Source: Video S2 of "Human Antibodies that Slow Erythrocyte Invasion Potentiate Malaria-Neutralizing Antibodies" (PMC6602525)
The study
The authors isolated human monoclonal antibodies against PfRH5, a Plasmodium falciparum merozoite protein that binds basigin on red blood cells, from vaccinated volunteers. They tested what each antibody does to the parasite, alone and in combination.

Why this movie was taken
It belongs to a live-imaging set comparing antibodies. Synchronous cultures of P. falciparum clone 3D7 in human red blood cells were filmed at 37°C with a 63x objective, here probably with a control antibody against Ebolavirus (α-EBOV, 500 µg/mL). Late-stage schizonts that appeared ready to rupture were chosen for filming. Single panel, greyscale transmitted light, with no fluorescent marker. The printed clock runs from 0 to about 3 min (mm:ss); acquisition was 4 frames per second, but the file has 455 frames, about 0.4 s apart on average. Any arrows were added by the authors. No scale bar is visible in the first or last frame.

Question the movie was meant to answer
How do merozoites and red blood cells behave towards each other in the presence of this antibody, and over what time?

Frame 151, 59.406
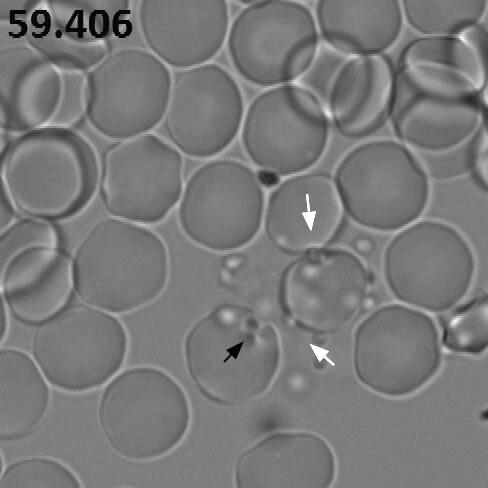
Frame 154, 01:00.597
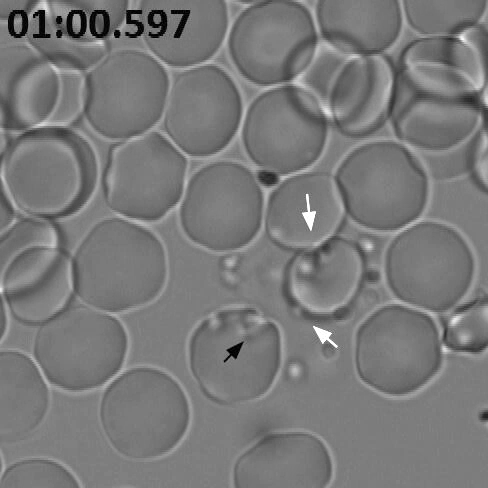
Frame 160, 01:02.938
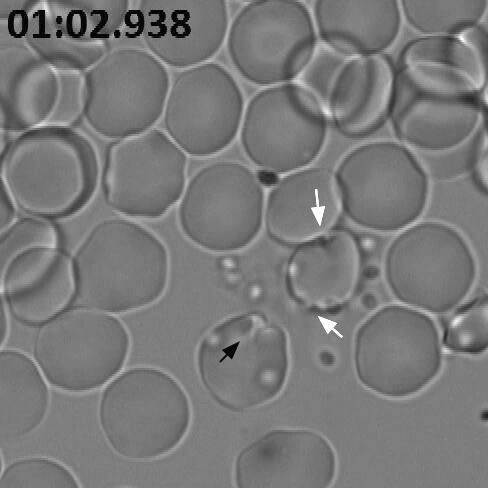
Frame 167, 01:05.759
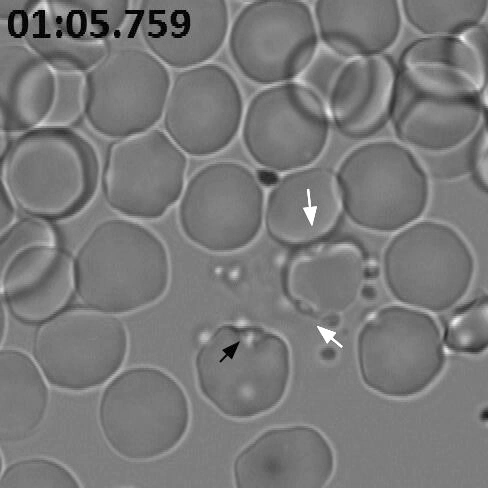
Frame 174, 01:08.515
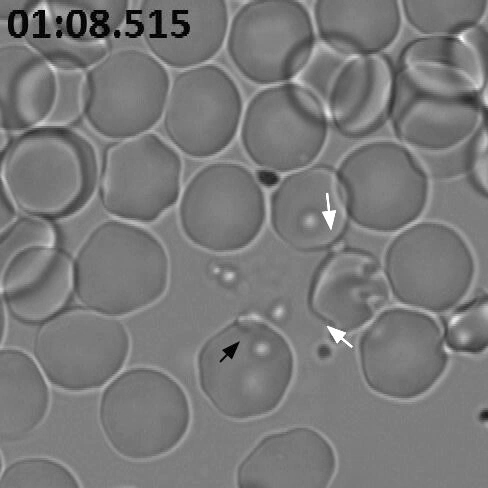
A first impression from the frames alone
Host contraction begins before the probable entry. Frames show: between 59.4 s and 01:00.6 this cell goes from a broad, thin-rimmed disc to a small profile with a thick rim. By eye its outline at 01:02.9 is already close to its final size. It broadens partly at 01:05 to 01:16 but does not clearly return to its pre-attack size, then settles as a near-circle by about 01:54. Notes 16 and 17 linked the lasting loss and rounding to the entry candidate at 01:18 to 01:25, but the first drop comes about 18 s earlier, during multi-merozoite folding. Established: rounding and echinocytosis follow invasion and can occur without it. Inference: attack itself, perhaps through rhoptry discharge, membrane permeabilisation or calcium and ion flux, may start a stepwise, partly reversible sphering. If so, the lasting small round shape is weaker evidence for entry, and for the control antibody, than the summary implies. Cupping or tilting could also shrink the outline.

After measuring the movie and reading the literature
Attacked red cell folds, part-recovers, then shrinks
A red blood cell attacked by several malaria parasites looks smaller for a few seconds while it is bent, regains part of its size, and then shrinks for good over the seconds when the authors' arrows suggest three parasites are entering.

The main test, whether the early drop is contraction or pose, cannot be run in a flat film without a membrane or calcium signal. What can be measured is outline area.

The first reader saw a red cell shrink at about one minute, roughly 18 s before what they took for the only entry. The outline part holds. Area falls from 0.95 of baseline to about 0.72 at 62 s while three of three uninvolved cells stay flat. The cell is then visibly notched and folded by merozoites. It opens to about 0.85, folds again, reaches about 0.88 at 75 s with a thin, disc-like rim, then declines from about 76 s to 0.66 at 94 s and stays there. Recovery is partial, not near-complete as my first draft said.

The entry timing does not hold. The caption says white arrows mark successful invasions, and three tracks sit on this host, ending near 80, 89.5 and 92 s. Their mean length, about 28.7 s, is close to the paper's 28.6 s mean invasion time, so I infer contact to end of entry. The lasting fall overlaps their closing part but starts slightly before the first ends.

Across the three films, three of three traced hosts with marked entry lost area for good: to about 0.65 in the main film, and to about 0.58 and 0.90 in the R5.011 film. Two of two traced failed-attack cells, one here and one with R5.016, dipped to 0.87 and 0.91 and recovered. That favours entry, not attack alone, as the source of lasting loss.

Two results cut the other way. The failed cells were bent less than the large losers. And the two R5.011 hosts, each with one sustained arrow track, ended very differently: the one folded for over a minute lost most, and the barely bent one lost about 10%. So attack strength, or unmarked extra entries, may matter. In that film the first host's outline never passed 0.76 after folding, before its arrow ended.

I put 70% on ordinary pre-penetration folding followed by loss linked to entry. Both are known: deformation before entry (PMC4344246), and stepwise surface loss, sphering at vacuole formation, and echinocytosis without entry when entry is blocked (PMC8206130). The caution that rounding alone does not prove entry is sound but published.

Seen: the area changes in six cells of interest and four controls. Untested: cause, calcium, membrane loss and exact entry start. The claim covers only these cells.

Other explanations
A. Attack itself starts a lasting sphering before entry (first reader): about 15%. For: incomplete recovery (about 0.88); the mmc2 first host stays at 0.70-0.76 from 107 to 127.5 s while its arrow ends near 138 s; final size tracks deformation in 3 hosts; echinocytosis can follow attack when entry is blocked by R1 peptide or cytochalasin D. Against: 2 of 2 failed-attack cells recover; the barely deformed entered host still loses about 10%.

B. The first drop is already the first parasite penetrating: about 10%. The lower arrow's end (about 80 s) minus the mean penetration of 10.7 s puts entry start near 69 s; the longest control value, about 22 s read from Fig 7B, would put it near 58 s.

C. Pure tilt of the main host: about 5% as sole cause, since a notch is visible. Tilt or folding to edge-on is plain in mmc2.

D. Focus, drift or tracing artefact: under 5%; uninvolved cells are flat in the same frames.

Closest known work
Nearest: PMC8206130 (opened; 4D lattice light-sheet). Same: intense deformation just before internalisation; stepwise loss of host surface area in single and double invasions (16 erythrocytes quantified); sphering that begins with vacuole formation; echinocytosis without entry under R1 peptide or cytochalasin D. Left as new here: only a 2D outline time course of a host with three marked invasions, and the incomplete recovery, which is not tested.

PMC4344246 (opened). Same: deformation, internalisation, echinocytosis in order; strong deformation correlates with success; echinocytosis virtually stops when PfRh5-basigin is blocked. Differs: deformation scored, no outline area.

PMC8184214, PMC10113305, PMC5333951: search abstracts only, not opened.

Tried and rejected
Free-running host tracker slipped at frames 154-174, replaced by anchored traces. First control run misplaced its seeds, repeated. The black-arrow neighbour's tracker slipped at frame 156, so frames 147-160 were re-traced. The mmc2 second-host trace overshoots slightly near a bump in frames 251-391, so its exact step time is uncertain. Fixed-patch interior brightness was dropped. Circularity was uninformative. My first-draft claim of near-full recovery was withdrawn after the every-frame trace. Not possible here: calcium dye, permeability, 3D shape, entry blockers on the same hosts.

